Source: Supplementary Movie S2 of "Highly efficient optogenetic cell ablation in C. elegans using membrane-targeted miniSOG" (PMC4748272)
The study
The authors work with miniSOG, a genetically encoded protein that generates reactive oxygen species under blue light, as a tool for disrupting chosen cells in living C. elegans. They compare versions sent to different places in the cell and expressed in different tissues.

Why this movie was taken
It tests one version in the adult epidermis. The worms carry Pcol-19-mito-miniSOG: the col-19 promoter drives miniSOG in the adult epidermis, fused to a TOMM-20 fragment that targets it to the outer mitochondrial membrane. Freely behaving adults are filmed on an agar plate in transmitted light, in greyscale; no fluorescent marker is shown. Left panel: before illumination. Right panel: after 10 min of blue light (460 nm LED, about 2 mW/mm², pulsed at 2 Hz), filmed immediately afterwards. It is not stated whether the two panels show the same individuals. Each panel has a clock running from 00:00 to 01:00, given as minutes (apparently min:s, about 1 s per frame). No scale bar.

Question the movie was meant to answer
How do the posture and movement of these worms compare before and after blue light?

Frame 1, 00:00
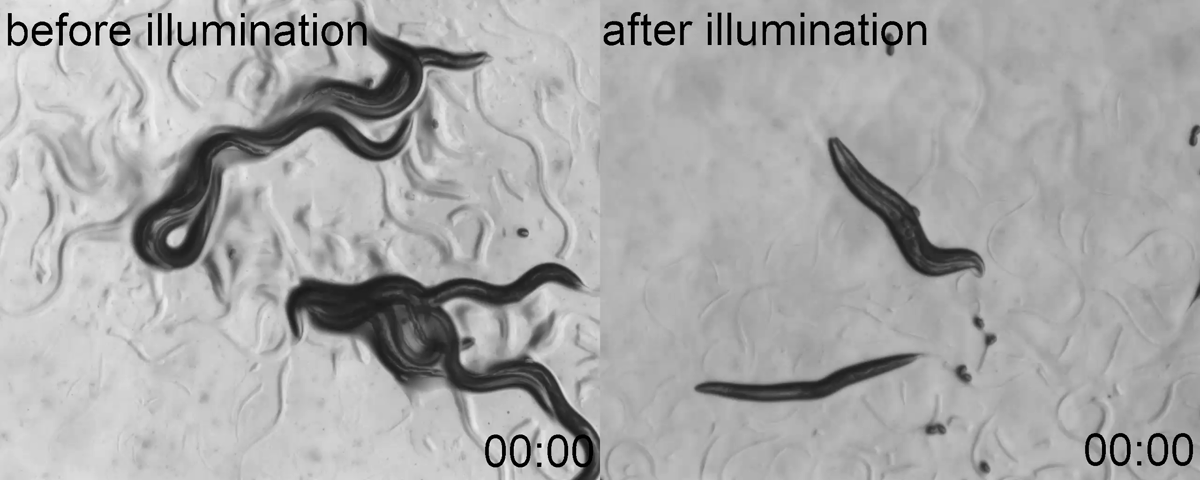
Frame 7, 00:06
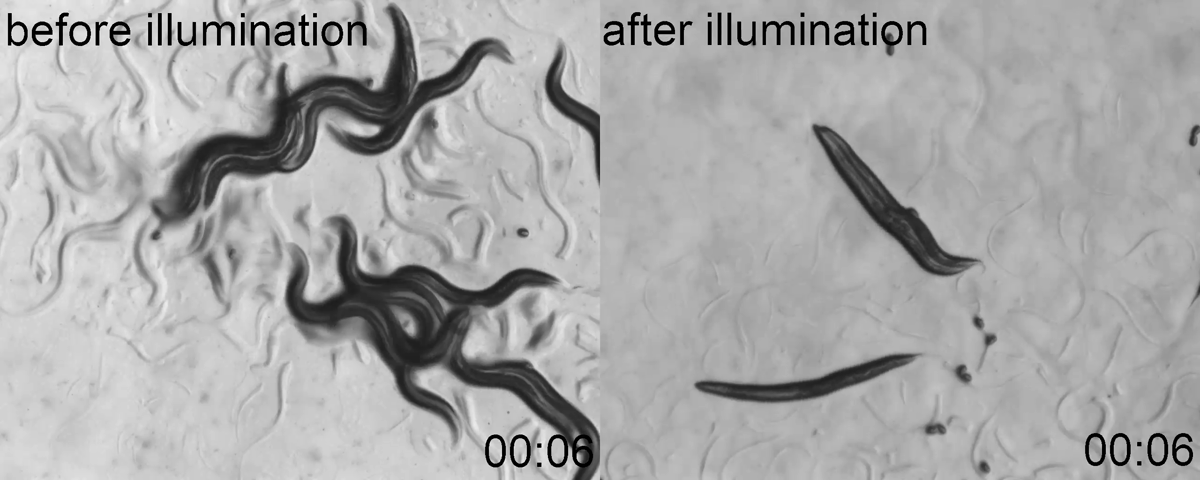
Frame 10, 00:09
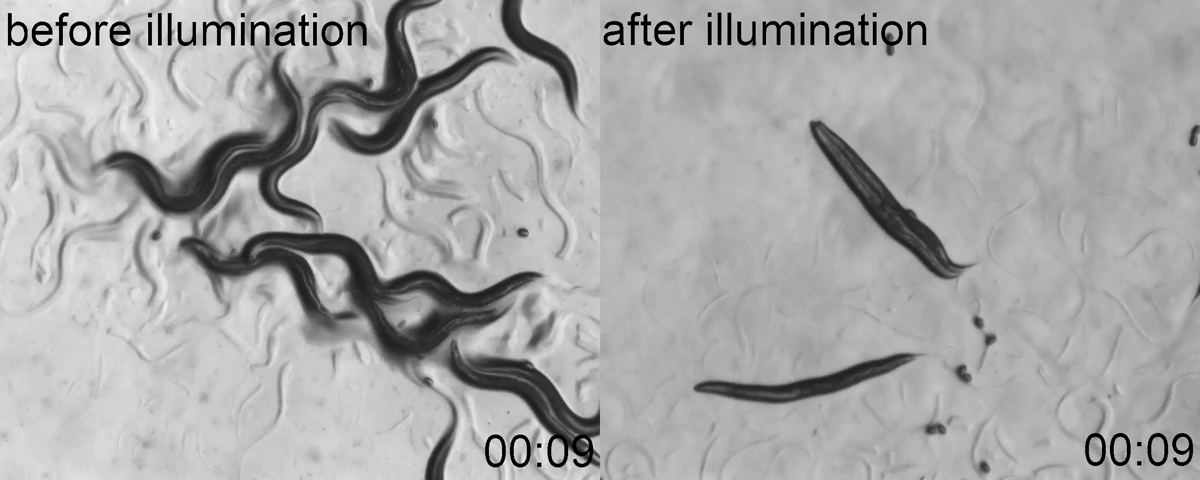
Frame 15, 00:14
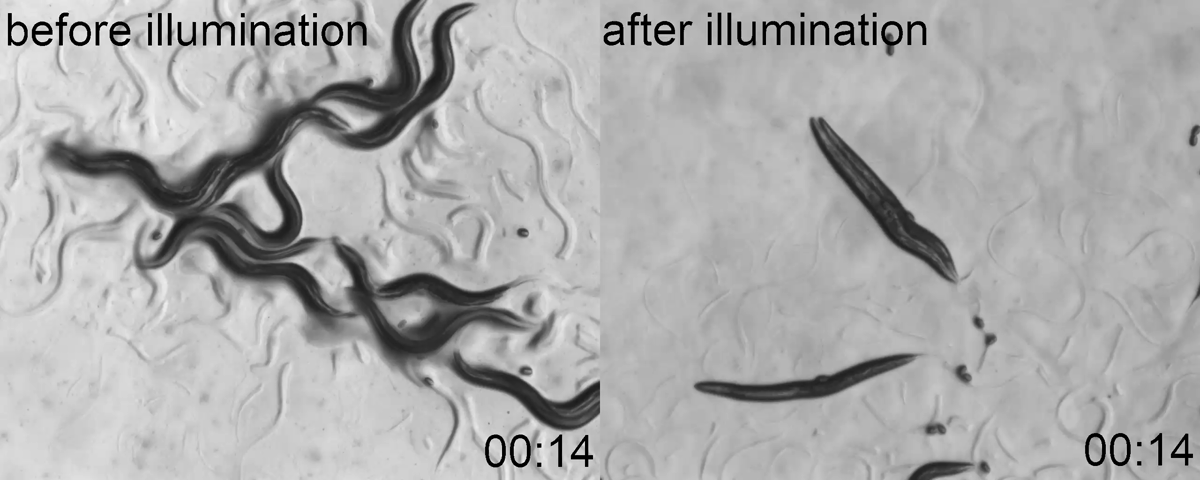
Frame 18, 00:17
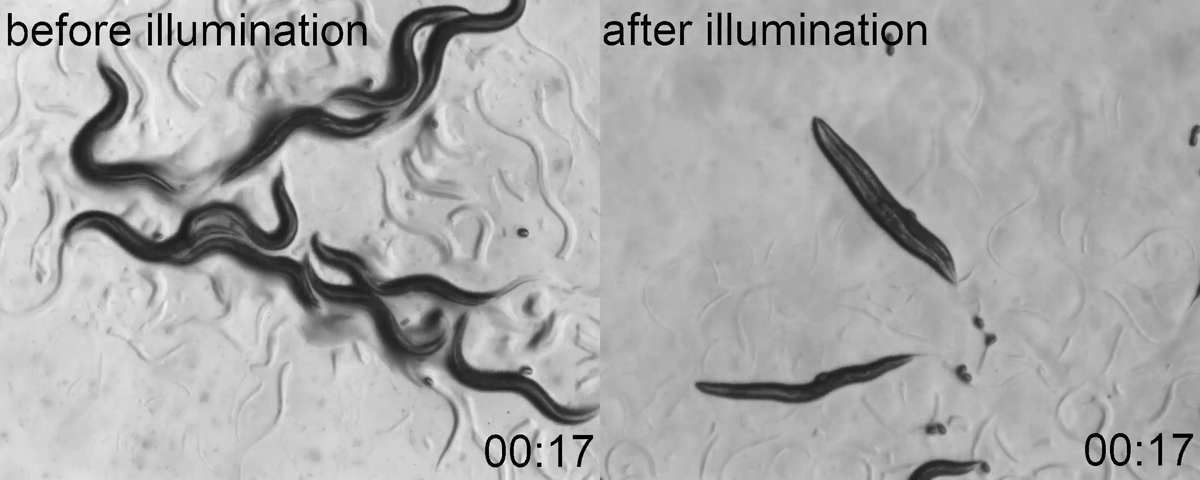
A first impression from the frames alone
Wave timing is slowed strongly while wave order and direction survive. Seen: after light, bends still pass in order (tailward in the pair, headward in the lone worm), but one takes about twelve seconds from midbody to the front. Before light, bends pass within a second or two. Inference: simple loss of muscle-cuticle attachment should reduce amplitude or thrust more obviously than it slows the rhythm. Slowing of this size suggests changed neural or muscle dynamics, for example from ions, ROS or signals released by epidermis, or proprioceptive feedback that is slow because bending is weak. This is a clue to mechanism, not proof.

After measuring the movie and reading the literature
A paralysed worm still makes faint, slow waves
After blue light damaged its skin, the one clearly visible single worm, described as paralysed, still passed small, ordered bends along its body, but they were weaker, closer together and slower than in healthy crawlers, and the movie cannot say whether muscle force, mechanics, illness or nerve rhythm is the cause.

Untested first: nothing in this movie measures force, attachment, stiffness or calcium, and only one single worm after light can be followed well. The cause of the slow waves is therefore open.

What is seen is real. The lone worm after light is nearly straight, yet its curvature map has oblique bands, meaning travelling bends. Headward bouts at frames 17-28 and 43-58 run near 0.025 body lengths per second, or 17-18 s per half body by ridge fits. A stricter test passes in 6 of 7 overlapping windows. The background does not drift and no frame repeats. The upper object, probably two worms, passes in only 2 of 7 windows; later it mainly changes shape slowly. A third worm enters and leaves at the bottom edge, so not every worm in view was immobile.

The comparison needs correcting. Healthy crawlers take about 4-6 s per half body, not one or two, and they often slow or pause. This movie's before panel is too tangled for a single-worm track, so the controls come from S1, S3 and S4.

The inference that timing is hit harder than amplitude is not supported. Amplitude falls 2.5-4.5 fold; frequency in the bouts, 0.08-0.09 Hz, lies inside the healthy range of 0.066-0.246 Hz. Wavelength is roughly halved, so wave speed is low partly because waves are short. Greater external resistance lowers wavelength and frequency in intact worms, so poor force transmission could give this pattern, by inference. A neural cause is not excluded: neuronal miniSOG ablation also leaves slow shallow bends. Ordinary dwelling fits poorly, because slow healthy windows (10 of 28) keep full amplitude; a dying animal remains possible.

Repeat: of four isolated paralysed worms in S3 and S4, one S3 worm shows faint directed signals in 5 of 7 windows, and the others in 0, 1 and 0. This replaces my earlier statement that S3 shows none. Light alone is unlikely, since 3 of 4 S1 after-light tracks crawl normally.

The paper reports linear posture, no progress and local twitches. Figure 1c suggests partial paralysis at 10 min of pulsed light, but Figure S1a shows complete paralysis at 10 min of continuous light, and S1f shows no mito-miniSOG slowing after 1 min. I saw no wave analysis in the parts opened. What remains new is small: in one worm, at least some twitches are ordered travelling bends.

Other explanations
1. Changed motor-neuron or muscle dynamics (ROS, ions, epidermal signals, feedback), about 25%. For: miniSOG ablation of premotor interneurons plus A motor neurons leaves slowly propagating shallow bends. Against: bout frequency lies inside the healthy range; Figure 5's title reports cell-autonomous killing (that figure was not opened).
2. Low drive from sluggishness or dying, about 25%. For: healthy worms are also slow in 10 of 28 windows; the paper reports death in 4-6 h. Against simple dwelling: those 10 slow windows keep rms 4.12-6.12 rad/L, against 1.4-1.7 in the lone worm. This does not exclude dying.
3. Imaging artefact, under 5%. For: 1 fps could alias fast waves. Against: no drift or repeated frames; smooth ridges over more than 10 frames; direction test passes in 6 of 7 windows.
4. Blue light alone. Against: 3 of 4 S1 after-light tracks crawl normally.

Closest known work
Nearest: PMC4748272 (opened in part), the same movie: paralysis, linear posture, local twitches. Left as new: in one worm the twitches form ordered travelling bends, with numbers.
PMC5780044 (opened, passages): neuronal miniSOG ablation leaves slowly propagating shallow bends. Same kinematics; different tissue.
PMC4277086 (opened, passages): resistance lowers wavelength and frequency; external load, intact worms.
PMC8560089 (opened, passages): optogenetic muscle inhibition straightens worms; proprioceptive model of load dependence; transient, different cells.
PMC4351089 and PMC5780042: abstracts in search listings only; muscle-to-cuticle force transmission and several rhythm generators.

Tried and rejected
Went against my first report: the S3 'absence' was wrong for one worm, which passes 5 of 7 windows once given its own shuffled null; the upper object's later waves fail the test; Fig S1a conflicts with a near-threshold dose; the edge worm moves.
Also rejected: drift and duplicates; this movie's before panel as control, too tangled; wavelength from weak windows; alternating direction as a firm claim. Windows overlap and the pass rule is uncorrected for multiple tests. A check returned no output and was replaced by a check.

